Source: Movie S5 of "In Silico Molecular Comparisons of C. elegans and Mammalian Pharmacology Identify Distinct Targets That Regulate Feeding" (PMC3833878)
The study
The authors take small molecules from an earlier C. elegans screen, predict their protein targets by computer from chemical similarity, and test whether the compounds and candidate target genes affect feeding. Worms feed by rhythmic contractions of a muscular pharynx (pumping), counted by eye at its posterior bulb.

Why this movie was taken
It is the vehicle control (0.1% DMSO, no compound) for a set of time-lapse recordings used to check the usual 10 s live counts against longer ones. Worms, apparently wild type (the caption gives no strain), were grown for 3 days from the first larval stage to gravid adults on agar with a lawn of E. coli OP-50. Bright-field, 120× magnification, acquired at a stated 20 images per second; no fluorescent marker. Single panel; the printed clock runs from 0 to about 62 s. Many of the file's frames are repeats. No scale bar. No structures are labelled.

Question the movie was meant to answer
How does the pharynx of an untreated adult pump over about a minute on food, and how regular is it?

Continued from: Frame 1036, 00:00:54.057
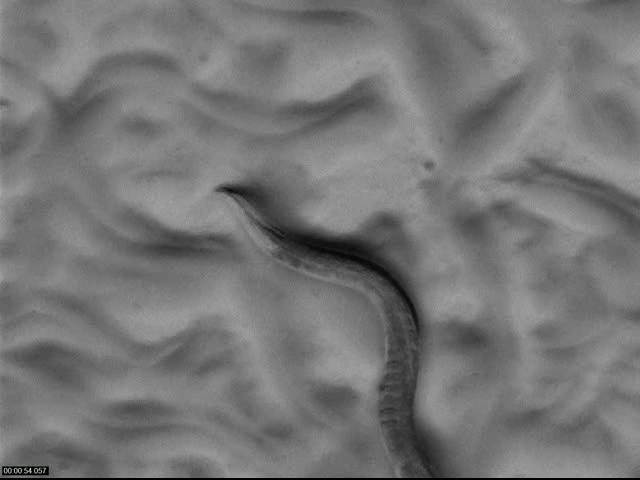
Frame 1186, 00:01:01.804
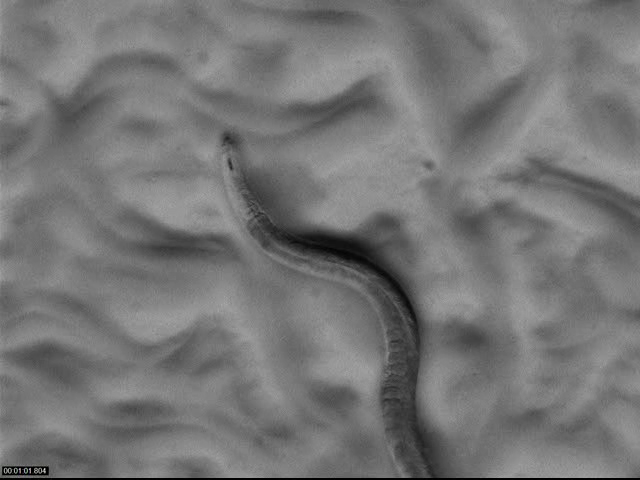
The worm ends the minute dwelling: it finishes its forward recovery, then goes on casting its head almost in place. The nose hooks inward at about 54.3, 55.8, 57.2, 58.4, 59.1 and 60.5 s and swings out between, a cast every second or so. The probable pharynx–intestine junction advances about a body width by 56.6 s, then nearly stops, so head motor neurons keep flexing the nose while the body-wave drive is low.

The mid-body ladder shifts forward along with the junction, so my preference for folding looks too strong; stacked oocytes or other internal contents remain possible.

This is where the pump is clearest. The junction is sharp, and the terminal bulb just ahead of it changes texture 4.3 times a second (about 260 per minute) from about 54.7 s, while the intestine behind it and the lawn beside it show no such rhythm. The frequency is narrow, 4.2 to 4.4 across the stretch, so pumping looks steady, though images this sparse cannot time single strokes and would also fit about 5.3 per second. At 60.4 s a dark slit enters the front of the corpus between one image and the next, then lengthens and shortens in almost every other image, as swallowed material would if each pump opened the lumen around it.

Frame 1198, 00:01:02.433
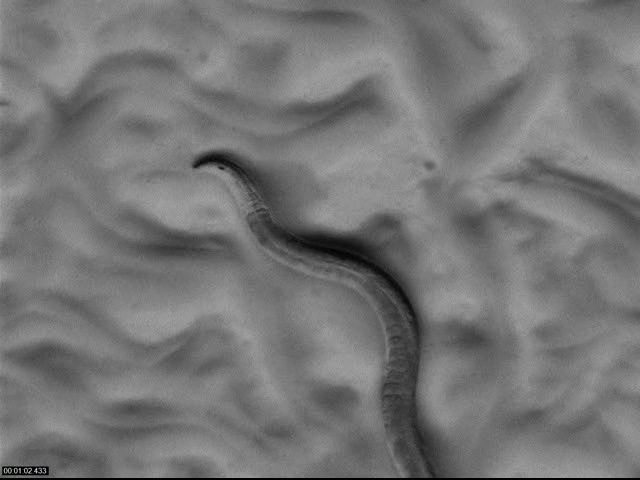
The worm ends the recording still dwelling, replacing its straightened head posture with another quick hook. Its nose swings toward the inner side of the bend behind the neck, fastest over the first 0.4 s, and then curls tighter by 62.4 s. The probable pharynx–intestine junction and the bends behind it stay nearly fixed on the lawn. Muscles on one side of the head are probably shortening while the body wave is almost stalled, and the clip ends before this bend can be passed back or erased.

The dark slit stays at about the same distance behind the nose. Its length still alternates between longer and shorter in successive images until about 62 s, faster than the head bends, which fits material in the corpus lumen being worked by pumps. Only in the last few images does it simply shorten as the head curls, probably foreshortened.

About two or three pumps would fit here at the rate the terminal bulb has just shown, and nothing suggests that it has stopped. The control worm therefore feeds while it dwells, although strokes this close to the image rate cannot be timed one by one.

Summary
*C. elegans* feeds with a pharynx, a muscular pump that draws in and grinds bacteria, while body-wall muscles move the animal across its food. From other work, pharyngeal muscle makes its own rhythm only under tonic acetylcholine, and MC and M3 neurons set its pace and contraction length [PMC4791602].

Two worms first crawl in opposite directions. The followed worm casts its head about once a second through most of the movie and advances in short bouts (about 3–12 s). It reverses and turns onto a new heading (about 13–20 s), runs six to seven body widths by 25.8 s, and slows. A second reversal, of about three body widths, and a turn follow (about 29–35 s), then slow probing. A third reversal, from about 46 s, is followed by a return on nearly the old heading by 54 s. It ends casting almost in place, which fits dwelling on food. Meanwhile the terminal bulb flickers rhythmically, and dark material moves from the mouth to the anterior bulb, so the worm is feeding as it moves.

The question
The untreated worm pumps at about 4.3 to 4.5 per second, or 260 to 270 per minute, wherever its terminal bulb could be followed: 7–10, 24–33, 42–45 and 55–62 s. The rate is similar in travel, around a reversal and in dwelling, and lies within the usual 200 to 300 per minute on food [PMC11427329]. In the best stretch (55–62 s) the frequency is narrow, 4.2 to 4.4 per second, and the intestine beside it shows none, so pumping looks steady. Two limits remain. Fresh images come about 9.6 times a second, so a true rate of 5.1 to 5.3 would look the same; rates up to 5.8 have been recorded in other conditions [PMC5296638]. Single strokes also cannot be timed, so missed pumps and short pauses cannot be excluded, and in the other stretches, where the bulb is shaded or the neck swings, the rate is unread or only weakly read.

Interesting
First, the worm hands some head bends back into the body (21–25 s) but erases others (36, 38–42 s). Erased bends may be sensory sampling, and retained ones steering. I am fairly confident of the difference, less of its function. Curvature tracking with calcium imaging of SMD, RMD and B-type neurons, plus silencing, could test this.

Second, two reversals precede new headings, but the third does not. Reversal and turning circuits may be separable, or reversal size may set the outcome. Three events make this tentative. Many tracked reversals, with imaging of AVA and turn-related neurons such as RIV, would test it.

Third, the neighbour backs up quickly at about 15.5 s, just as the followed worm ends its own withdrawal. Touch, a shared disturbance or chance could explain this, and I have low confidence in any link. Comparing paired with isolated worms, and touch-defective *mec-4* mutants, on a vibration-controlled stage would help.

